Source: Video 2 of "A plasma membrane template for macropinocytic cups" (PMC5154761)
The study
The authors use 3D live imaging of Dictyostelium amoebae to ask how cells organise actin to build macropinocytic cups, the cup-shaped plasma membrane extensions (circular ruffles) that take up liquid, and where signalling molecules and actin regulators lie in them.

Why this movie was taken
It is part of the basic description of the life history of the cups. It shows a detail of one growing (vegetative) cell of the axenic strain Ax2, which lacks the RasGAP NF1; no drug treatment is stated. Green is pakB-CRIB, a reporter for active Rac; red is LimEΔcoil, a reporter for F-actin. Lattice light sheet microscopy, deconvolved, shown as maximum intensity projections. The same region is seen from three perpendicular angles: front (top), en face (below left) and side (below right), with active Rac in the left half and F-actin in the right half. The clock is in min:sec, 00:00 to 01:57; 40 frames, so about 3 s apart. No scale bar.

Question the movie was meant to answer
How do macropinocytic cups arise and change over time, and how does the distribution of active Rac compare with that of F-actin?

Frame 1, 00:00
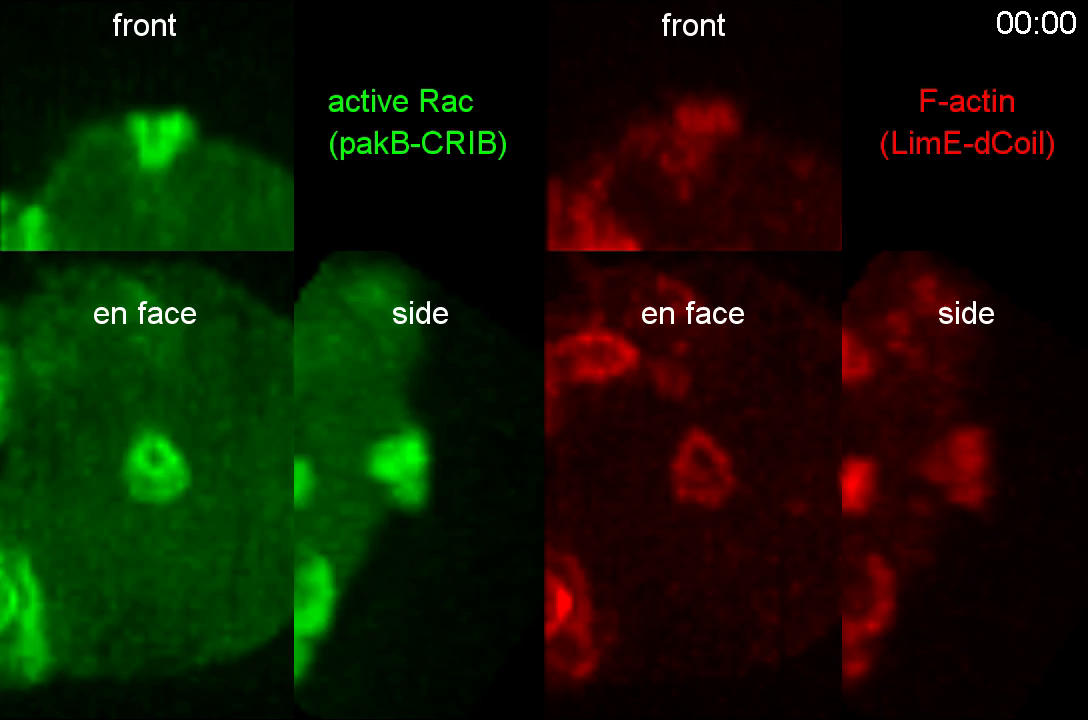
This vegetative Ax2 amoeba feeds by drinking: it pushes its plasma membrane into cups that close around medium and become macropinosomes. From other work, each cup forms around a membrane patch rich in active Ras and PIP3. The SCAR/WAVE complex gathers at the patch edge and, switched on by Rac-GTP, drives Arp2/3 to build branched actin that raises a circular wall. Ax2 lacks the RasGAP NF1, which normally restrains Ras, so its patches and cups can grow large. The movie asks whether active Rac marks only the growing rim, as SCAR/WAVE does, or the whole cup, and how F-actin follows.

The cell already carries a small, probably young, cup at the centre of the field. Its walls stand out from the surface and taper to a base sunk in the cortex, giving a V in the front view and a closed ring around a tiny hollow en face. pakB-CRIB is strong along both walls and down to the base, so Rac appears active throughout the cup, whereas LimEΔcoil is brighter in the projecting walls and weaker, patchier at the base. Diffuse pakB-CRIB in the cytoplasm is probably unbound reporter. Larger actin-rich structures at the edge of the region, some ring-shaped, suggest that the cell runs several cups at once. One is also rich in pakB-CRIB, but another, an F-actin-rich oval, has little, so it may be a cup or vesicle already past its Rac phase.

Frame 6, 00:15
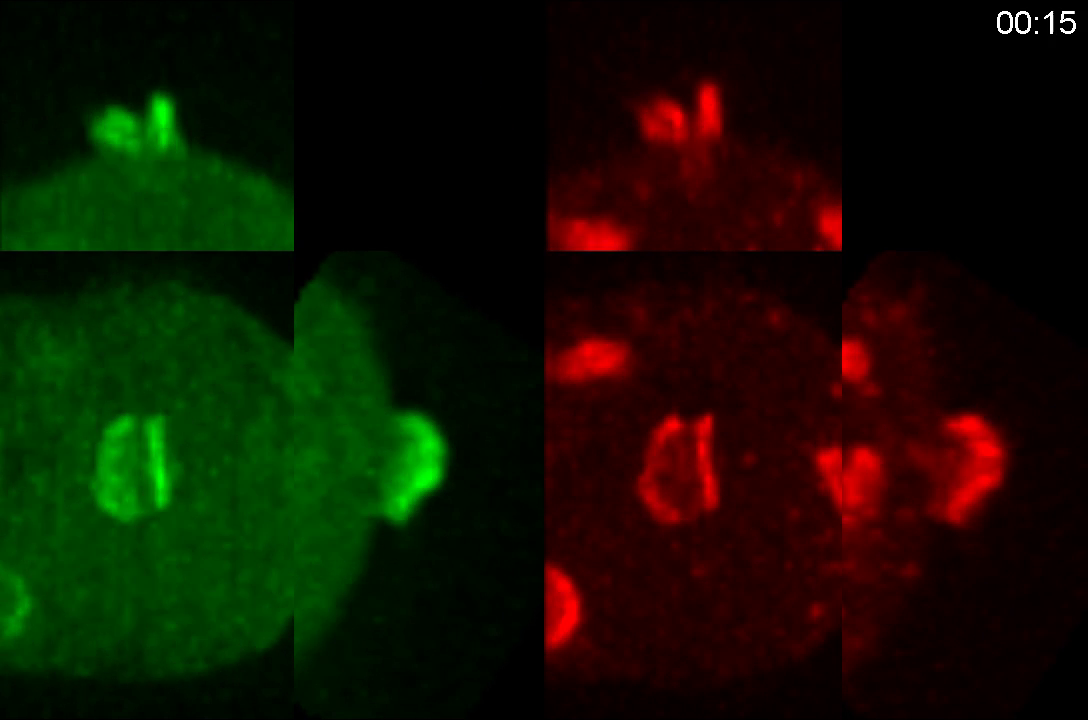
The cup is in its growth phase, which supports calling it young: its walls rise and spread along one axis. En face, the small ring becomes a longer D-shaped mouth, one wall curved and leaning outward, the other straightening into a thin sheet, with a narrow gap at one end. Most of this reshaping comes after about 00:09, so the wall probably advances unevenly around its rim.

LimEΔcoil strengthens in the walls up to about 00:09 and then traces a crescent-shaped outer edge seen from the side, consistent with branched-actin assembly by SCAR/WAVE and Arp2/3, neither of which is imaged here. pakB-CRIB stays strong in both walls and covers the face of the leaning one, while F-actin outlines it more sharply, so active Rac is not confined to the extreme rim.

The base takes a different course. It stays Rac-rich and reaches deep below the walls until 00:09. By 00:12 it is a rounded body joined to them only by a dimmer neck, and by 00:15 its pakB-CRIB has sunk almost to the level of the cytoplasm, leaving a faint actin stalk. The cup may have pinched a small macropinosome off its base, a route known in this amoeba (PMC7614961), or the base may simply have lost active Rac. Without a fluid marker the two cannot be separated.

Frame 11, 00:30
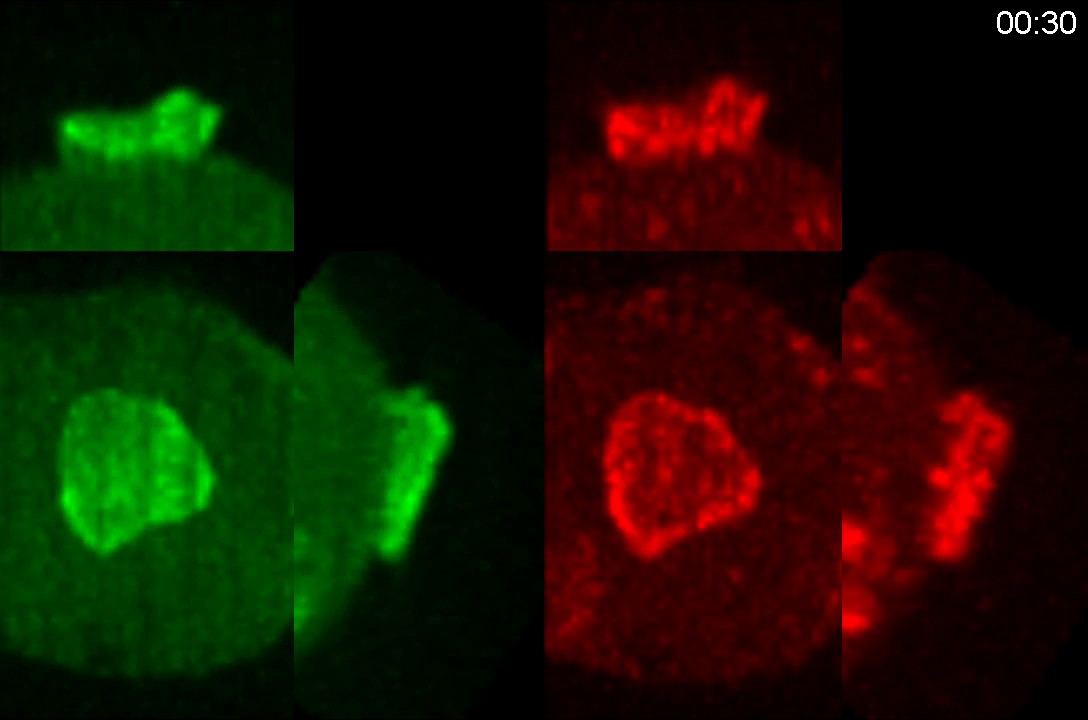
The cup now grows mainly by widening. Its straight wall tips outward from about 00:18, the notch between the walls fills with pakB-CRIB, and the mouth becomes one continuous, angular ring enclosing roughly 2.4 times the area, with little gain in height. A new, broad floor forms at the cell surface where the two Rac-rich walls meet, while the old actin stalk fades beneath it after 00:21 without regaining Rac. The former base was therefore lost rather than drawn outward, and the signalling patch probably spread through the walls to make the wider cup.

pakB-CRIB covers almost the whole face of the cup, while LimEΔcoil is strongest around the rim, most clearly at 00:24–00:27, and speckled within. Active Rac therefore extends well beyond the densest actin, as also measured in other Ax2 cups (PMC7416115), so another factor, probably SCAR/WAVE at the patch edge, must concentrate polymerisation there.

The neighbouring ring, whose pakB-CRIB has been falling since the start, nears cytoplasmic level by about 00:21. Its F-actin is still strong at 00:18 and drops to about half only around 00:24–00:27. Rac probably switches off before the existing actin is dismantled, perhaps after closure, which is not visible here.

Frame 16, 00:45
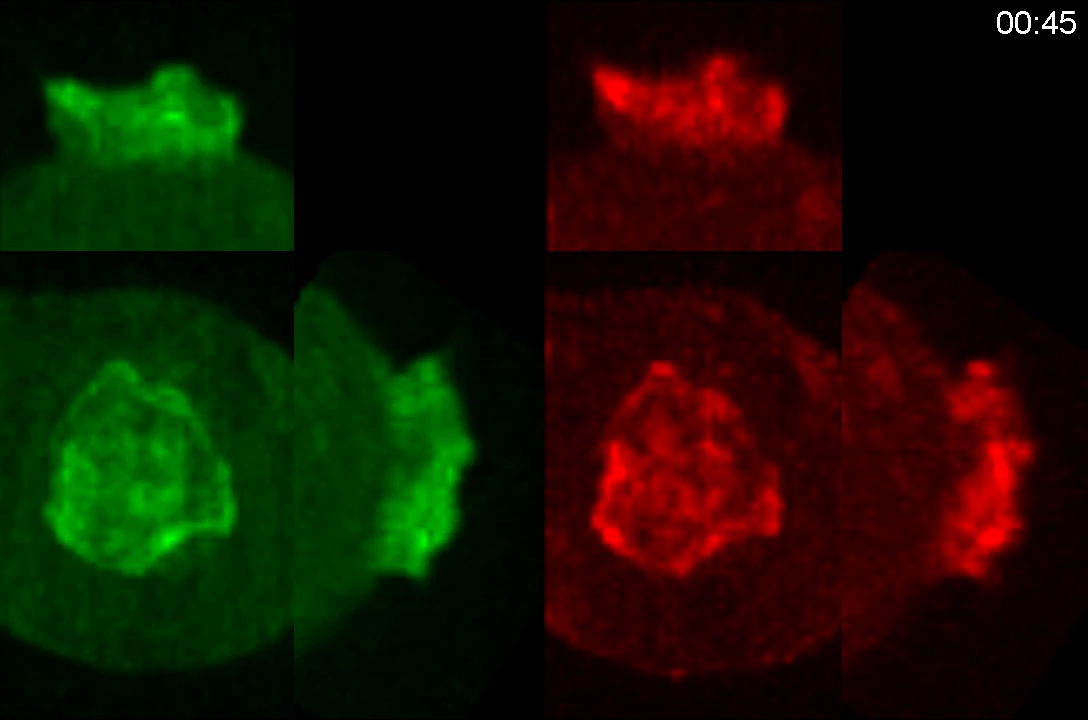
The cup keeps expanding, and its walls now also rise. The mouth gains roughly half again in area, while the rim climbs into separate peaks, one sharpening markedly after about 00:39. Actin assembly is probably uneven around the perimeter, making a ruffled crown rather than an even collar. One peak, rich in both reporters, projects furthest from the cell yet lies inside the mouth's outline en face, so part of the wall probably folds or leans inward. The mouth remains open.

pakB-CRIB still covers the cup, but its smooth sheet becomes mottled within a thin bright rim. LimEΔcoil becomes patchier and stronger across the interior, reducing the earlier contrast with the rim. Folded walls overlapping in projection could contribute to both changes, so they need not mean that Rac is switching off or that actin is assembling at the base.

The neighbouring structure's last actin fragments disappear by about 00:36, consistent with disassembly after Rac activity is lost.

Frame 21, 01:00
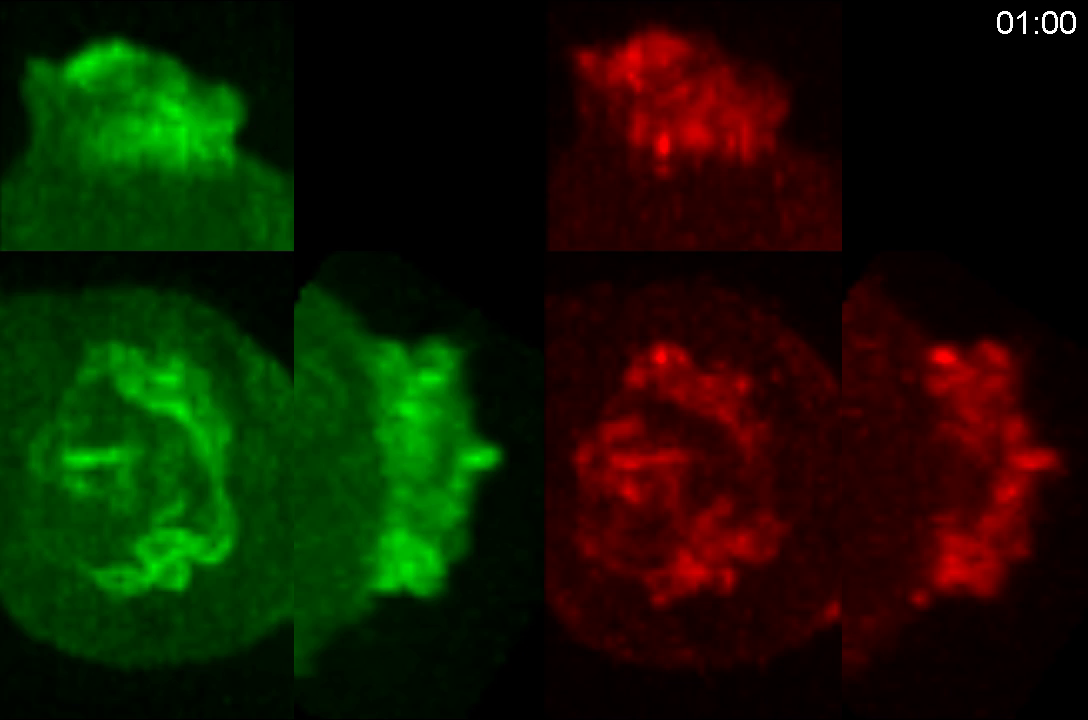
The cup shifts from widening to reorganising its walls: its outline grows only slightly, while its lining breaks into thick folds and one wall sends a sheet of membrane outward. From about 00:54 this sheet appears as a straight bar inside the mouth. It is an arch in the front view and a thin projection from the side, so it is probably an upright blade seen edge-on, rich in both active Rac and F-actin. It may be an infolding lip that could help close the cup, but the mouth is not visibly sealed.

Between the folds, both reporters fall across much of the interior, most clearly after 00:54. Active Rac therefore no longer covers the whole cup. pakB-CRIB also fades along the wall beside the blade, where patchy LimEΔcoil persists, again consistent with Rac declining before actin is dismantled. F-actin looks dimmer overall at 01:00, but the cytoplasm dims in step, so this reflects display scaling and not general disassembly.

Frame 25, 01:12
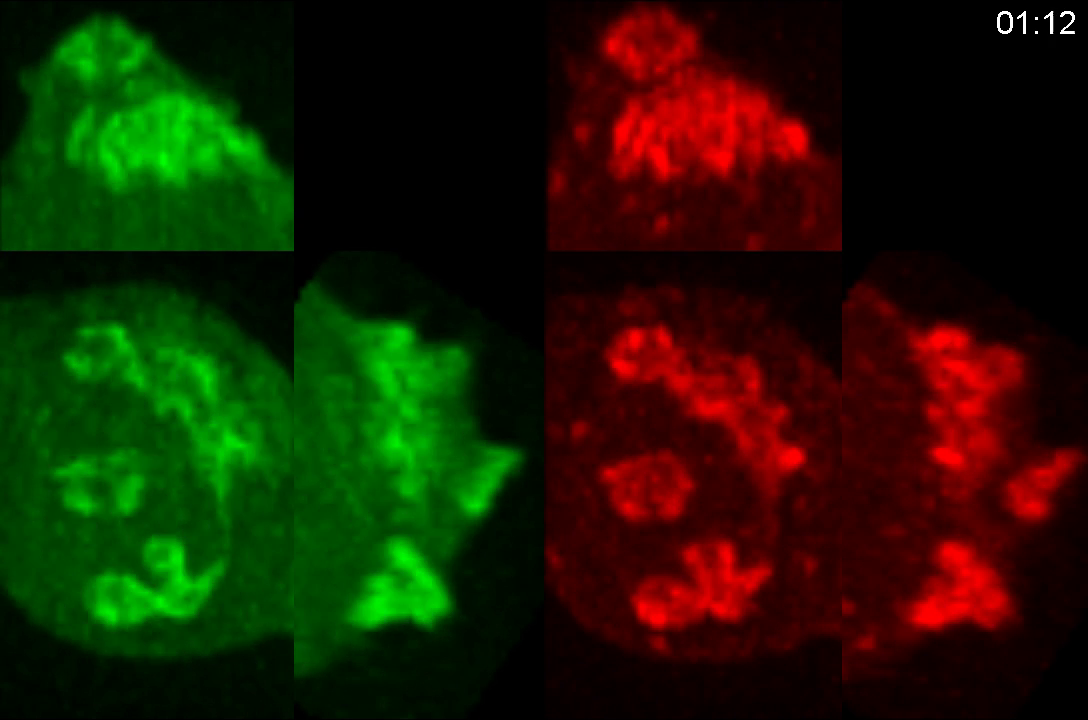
The large cup is breaking up into several smaller domains rather than visibly closing as one. Its interior clears of both reporters, and between 01:03 and 01:09 three separate Rac- and actin-rich regions emerge: a long folded band, a compact central patch and a lobed cluster. The wall between band and cluster thins to a faint pakB-CRIB thread with little F-actin, so polymerisation there has probably weakened while some Rac stays active. The signalling patch has probably split, though Ras and PIP3 are not imaged. In a model of such cups, an inhibitor that builds up behind the expanding patch breaks it into fragments that can each raise a new ruffle (PMC8560551).

Small rings form within the fragments. The blade broadens into a hollow, F-actin-rich ring projecting from the cell, so it now looks less like a closing lip and more like a possible daughter cup. Cytoplasm, marked by diffuse pakB-CRIB, fills the space beneath it from about 01:03, so the cell body bulges outward where the cup was hollow and carries the central fragment at its tip.

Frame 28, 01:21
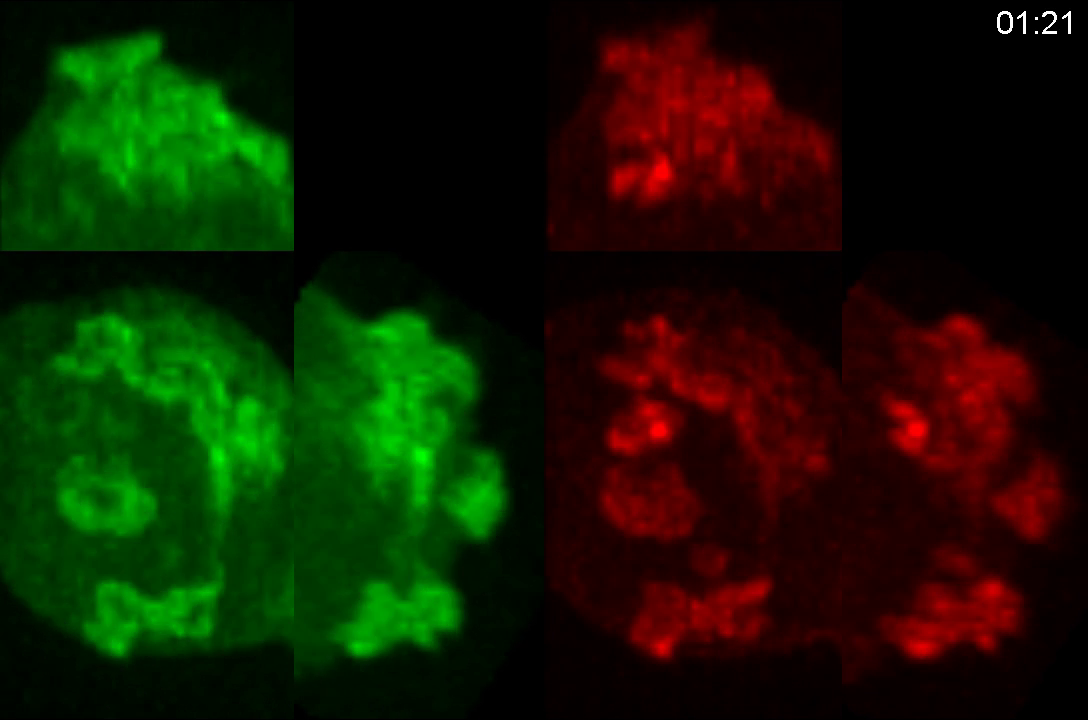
The fragments now follow separate fates. A small ring on the lobed cluster separates between 01:12 and 01:15 as a closed, hollow circle in both reporters, and loses pakB-CRIB by about 01:18, while its LimEΔcoil shrinks to a spot that is still fading at 01:21. This repeats the order in the neighbouring ring: Rac activity falls before actin is dismantled. The detached, rounded outline favours a small macropinosome, which from other work keeps its actin coat for some seconds (PMC7616836), but without a fluid marker collapse cannot be excluded.

The central fragment stays rich in both reporters and broadens, with pakB-CRIB outlining a small hollow, supporting a daughter cup. The long band spreads outward, and its connecting thread regains pakB-CRIB with little F-actin, so Rac signalling there has recovered.

A new F-actin focus appears around 01:18 beneath the band, deeper in the cell, and by 01:21 is the brightest structure, ring-like around a dark centre, with little matching pakB-CRIB. It probably assembles independently of the cup's Rac, perhaps on an internalised vesicle. LimEΔcoil looks dimmer elsewhere, cytoplasm included, because display scaling follows this focus.

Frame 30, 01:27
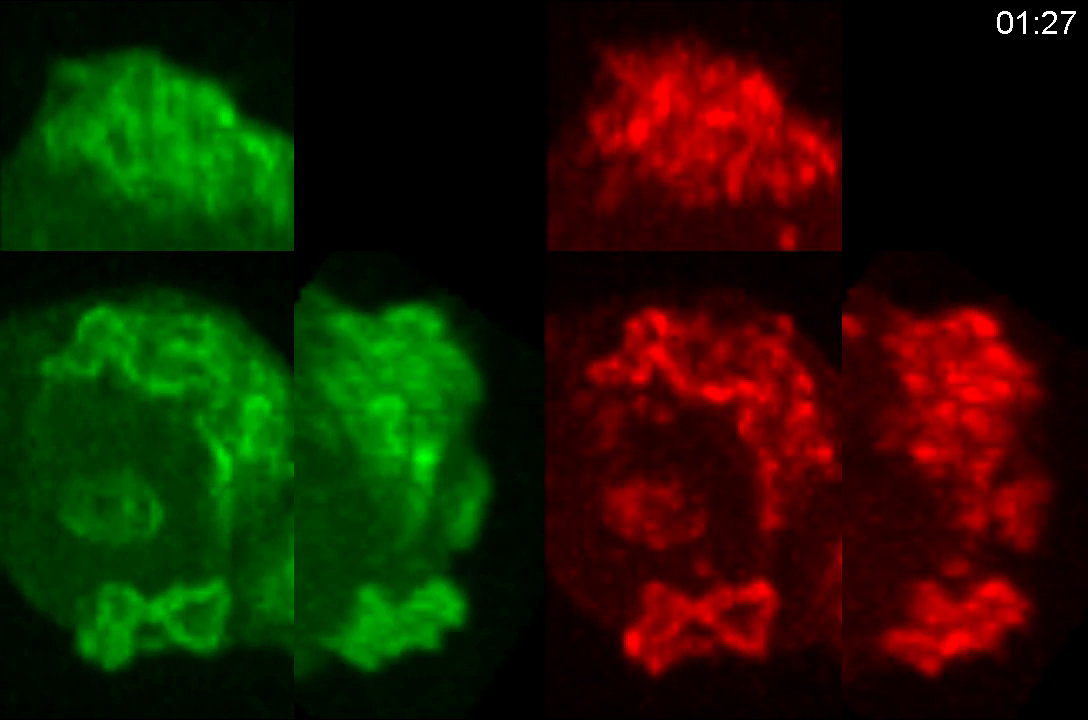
The fragments now diverge into growing and failing domains. The lobed cluster resolves by 01:24 into two adjoining loops, with both reporters along their walls and a dim hollow in each, so it is probably becoming a pair of daughter cups. The long band stays active and folded, and F-actin now reaches down the upper part of its thread while the thread's far end loses pakB-CRIB, leaving band and cluster more separate.

The central fragment falters after 01:24. Its pakB-CRIB dims, and its rounded projection sinks into a low cap, while patchy F-actin remains. Rac again seems to fall before actin is dismantled, and the fragment looks more like a daughter cup retracting than one sealing, though a small closure cannot be excluded.

The deep F-actin focus breaks up by 01:24 and is almost gone by 01:27, a burst of roughly 9 s without matching pakB-CRIB, which fits brief assembly on an internal vesicle. At the edge of the region, between band and cluster, a diffuse patch gains pakB-CRIB and then some F-actin by 01:27, so Rac is probably switching on at a further site.

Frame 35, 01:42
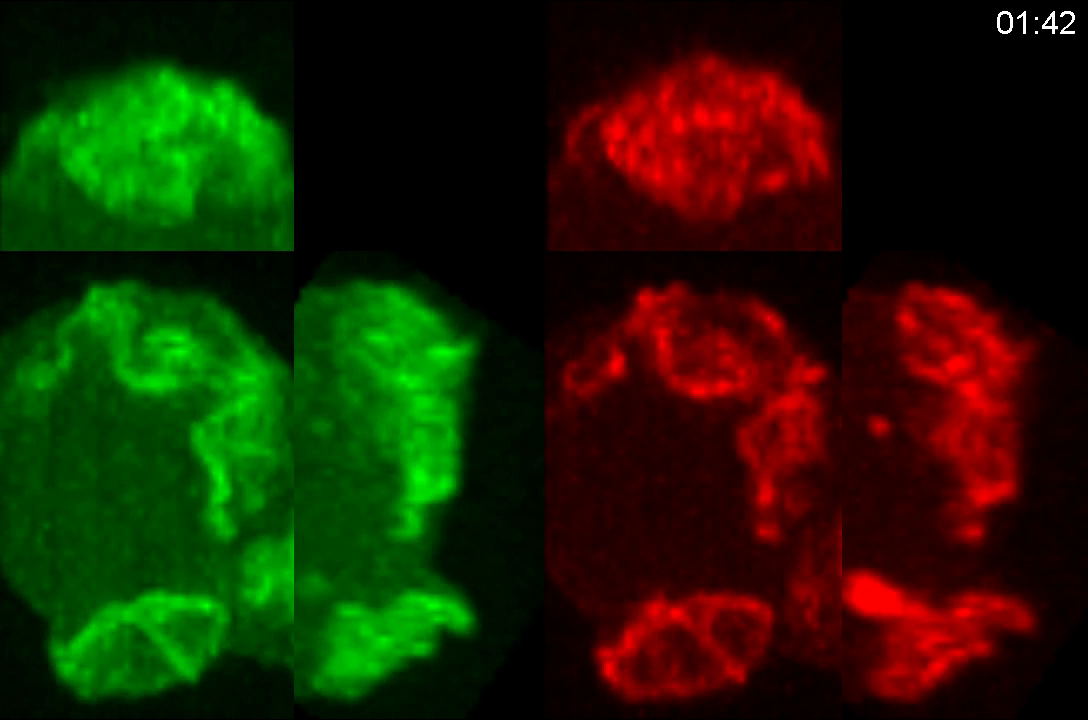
The broken-up cup now settles into several daughter cups, while one fragment fails. The lobed cluster's two loops widen, and by 01:36 the pinched junction between them becomes a straight wall dividing one oval. LimEΔcoil outlines the rims and this wall, whereas pakB-CRIB also fills the hollows, repeating the early cup's pattern of active Rac beyond the densest actin.

The long band resolves into a rounded ring, an angular ring and a small loop, probably because shrinking Rac domains reorganise actin around their own edges. The thread is now a short tail of the angular ring. The patch between band and cluster, at the edge of the region, keeps gaining both reporters.

The central fragment loses pakB-CRIB by about 01:30 and its F-actin by 01:36 as its cap flattens. No vesicle is seen leaving it, which favours retraction and again places Rac loss before disassembly.

From 01:39, intense F-actin appears deep in the side view, with a smaller spot elsewhere by 01:42, and pakB-CRIB does not rise to match either. The larger one has no counterpart en face, so it lies outside the part of the cell shown there and need not border the paired cups. Its rounded shape would fit internal assembly like the earlier burst.

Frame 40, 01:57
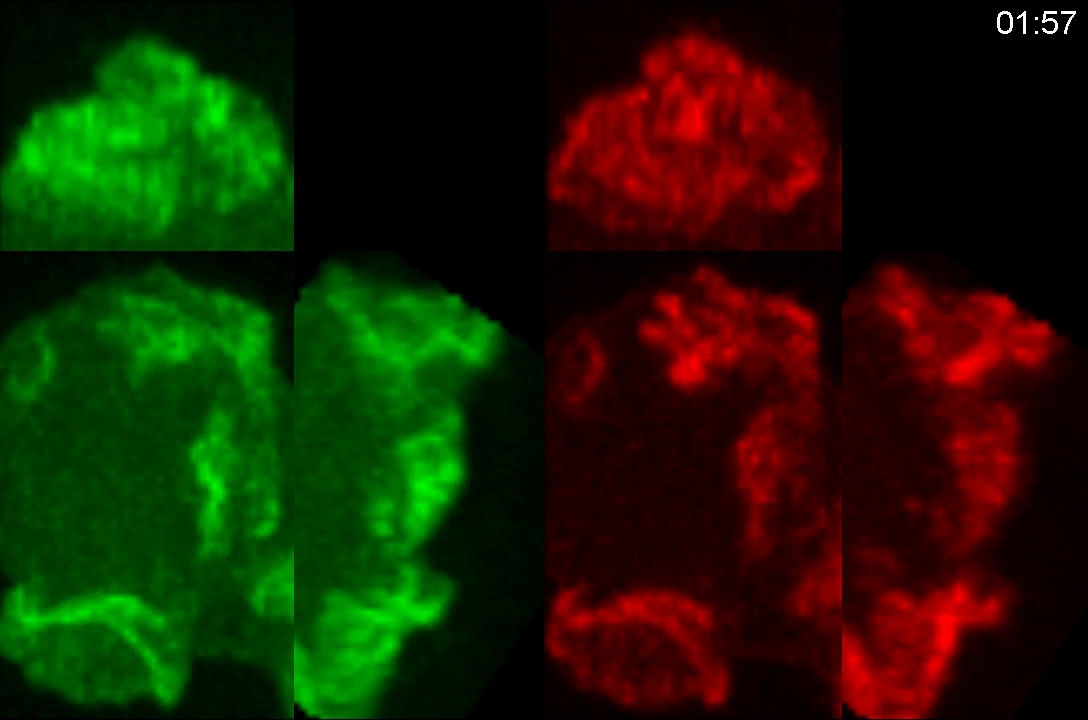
The daughter cups now remodel rather than simply mature. In the pair, one cup expands while its partner fails: the partner's outer wall fades in both reporters from about 01:48, and by 01:54 the former dividing wall has bowed into the rim of a single larger cup. Its interior keeps diffuse pakB-CRIB, with stronger signal at the rim. The dividing wall never disappears, so the cups probably did not fuse; it may survive because active Rac persists on the winning side.

The long band's rounded ring loses its clear hollow after 01:48. Its F-actin gathers into a compact clump by 01:54, while its pakB-CRIB declines slightly and a blunt projection rises there. Folding or closure could explain this; no sealed vesicle is resolved. The angular ring opens into a wider loop by 01:51 and holds its F-actin to the end, with pakB-CRIB strongest along one wall. Its dimmer LimEΔcoil at 01:57 is shared by the cytoplasm, so it does not mean that actin is being lost. The small loop persists as a clear ring.

The deep F-actin stays intense until about 01:51, becomes a hollow ring at 01:54 and is nearly gone by 01:57. It lasts longer than the earlier burst, but its change from a solid focus to a ring again fits actin around an internal vesicle.

